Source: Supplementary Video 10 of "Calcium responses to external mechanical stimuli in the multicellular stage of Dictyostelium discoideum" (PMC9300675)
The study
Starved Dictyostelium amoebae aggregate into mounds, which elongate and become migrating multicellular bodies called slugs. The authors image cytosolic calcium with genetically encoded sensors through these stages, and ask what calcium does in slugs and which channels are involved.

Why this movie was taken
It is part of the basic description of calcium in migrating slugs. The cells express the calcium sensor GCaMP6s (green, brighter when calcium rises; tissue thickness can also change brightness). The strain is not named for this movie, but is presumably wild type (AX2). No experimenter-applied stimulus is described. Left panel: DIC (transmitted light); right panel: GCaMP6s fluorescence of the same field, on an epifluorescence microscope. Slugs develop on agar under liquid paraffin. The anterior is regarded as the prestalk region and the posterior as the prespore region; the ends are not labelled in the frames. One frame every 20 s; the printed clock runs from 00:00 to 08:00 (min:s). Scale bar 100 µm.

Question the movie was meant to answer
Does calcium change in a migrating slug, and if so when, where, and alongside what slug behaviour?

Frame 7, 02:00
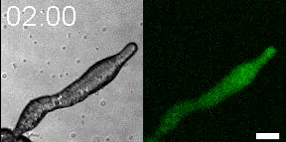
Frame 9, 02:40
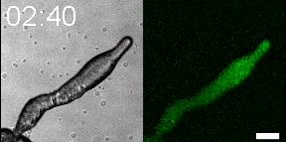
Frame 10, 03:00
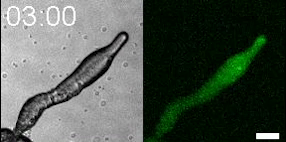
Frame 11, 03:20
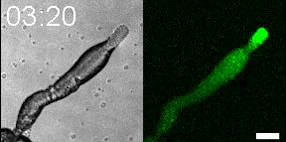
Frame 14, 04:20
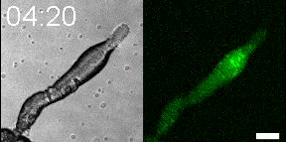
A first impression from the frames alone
The tip cells fire calcium together in the same 20 s in which the tip comes down and flattens. Seen: at 03:00 the tip is slim, dark-rimmed and moderate in GCaMP6s. At 03:20 it is broader, grainy, without its refractile rim, about 25 µm farther forward, and saturated over roughly its last 80 µm. The rest of the slug is nearly unchanged. Three minutes of turning, including the fastest swing, gave no such rise. Flattening thins tissue, so thickness predicts dimming and not saturation. Inference: landing on a surface, most likely the agar, triggers the burst, perhaps through mechanosensitive calcium entry. No stimulus was applied, so the slug may be sensing its own contact. The order of contact and calcium is unresolved, and a calcium rise that relaxes and spreads the tip remains possible.

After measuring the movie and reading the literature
Slug tip lights up when it touches down
When the raised tip of a slime-mould slug drops onto a surface, its cells light up with calcium within the same 20-second frame, an event the source paper already shows, plots and explains as a response to touch.

What cannot be said comes first: with one frame every 20 s, this movie cannot order touch and calcium, and neither can the one other spontaneous touchdown I found. Contact is read from DIC, not measured.

What is seen is clear. A slug swings its slender raised end for three minutes at steady GCaMP6s. Between 03:00 and 03:20 the end changes from a dark-rimmed finger to a grainy, rimless lobe about 33 µm further on, as tissue looks when it lies against a surface. In that frame, brightness in the last 80 µm goes from 71 to 156 and is clipped, while tissue 400-600 µm back stays at 43-44. The observation is confirmed, with small corrections to lengths.

It is calcium and not optics. The tip is dim again by 04:00 while still down, below its starting level, and one frame after onset the bright zone has moved back to about 200 µm.

Touch and calcium coincide in 2 of 2 spontaneous touchdowns. In Video 11 a mid-body patch flattens and goes from 33 to 143 in one frame, with the rear at 23. Imposed touch is followed by a burst in 3 of 3 movies: tip prick, rear prick and press. The press resolves order: in Video 12 the slug is flattened at 00:05 with brightness down, 49 to 40, and rises only at 00:10-00:15. So for an imposed press, touch leads and flattening alone dims. In the one iplA- natural contact shown, the rise also follows touch.

Evidence the other way: Video 9 has two tip bursts, both starting as the tip stops advancing, with no DIC to show contact; Supplementary Figure 3 shows irregular bursts. Calcium acting first on posture, or coincidence, remains possible. I put touch as trigger at about 87%.

All of this is the source paper's own argument. Figure 2c shows these frames with an arrow at contact, Figure 2d plots them, and the text links bursts to touching agar. Pressing tests point to influx plus iplA-dependent release, not Piezo; that these routes act in this touchdown is inferred. The single-cell precedent is Piezo-dependent squashing. One caution: Figure 2d marks contact at 03:00, but the first landed image is 03:20.

The finding is real and already published, so it scores low. The residue is that the response spreads far after tip contact (2 of 2) and stays mostly local after mid or rear contact (2 of 2), with touch strength unmatched.

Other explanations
(1) Calcium rises first and lets the tip relax and fall (about 8%). For: order unresolved in both spontaneous events; in Video 9 both bursts (2 of 2) begin just as the tip stops advancing (front 80→151 with tip at 171 px, and 70→125 with tip at 88 px), so calcium could change posture or motion first. Against: touch precedes calcium in Video 12 and in the one iplA- natural contact shown, where the rise lags by about 40-60 s; imposed touch is sufficient, 3 of 3. (2) An irregular spontaneous burst coinciding by chance (about 4%). For: Supplementary Fig. 3 shows several bursts in 60 min with no contact displayed. Against: 2 of 2 touchdowns match in both time and site. (3) Thickness, focus or optical artefact (under 1%). For: the tip enters a new focal plane. Against: the rise ends while the tip stays down, leaving it at 26-35, below its starting 61-74; flattening in Video 12 first dims; the bright zone moves back into unflattened tissue.

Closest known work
PMC9300675 (source, opened): the identical event and the same reading; nothing of the submitted finding is left as new. PMC7007555 (opened in part): squashing single Dictyostelium cells raises cytosolic calcium and switches them to blebs through Piezo; same load-to-calcium logic, but single cells and Piezo-dependent. PMC3919814 (search abstract only): PKD2 in shear-flow sensing by single cells. PMC6345914 and PMC6478855 (search abstracts only): conflicting accounts of cAMP waves in slugs; no contact-triggered calcium in the abstracts.

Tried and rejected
Ordering contact and calcium within Video 10 from DIC and fluorescence tip positions: DIC edges were unstable, so DIC offsets and widths in checks are not used. Half-maximum tip tracking in a check failed after the burst because the tip was dim. The Video 12 whole-field step at frame 31 (13.7→18.5) was first taken as the calcium rise; the images show it is the press moving and flattening the slug, and the calcium rise starts at frames 33-34. Video 12 also repeats some frames (frame difference about 0.18 at 26, 32, 38, 44), so its printed clock was used. Lamp jump, thickness and focus rejected. Searches for other slug touch-calcium reports gave only the source; a placozoan search was irrelevant.

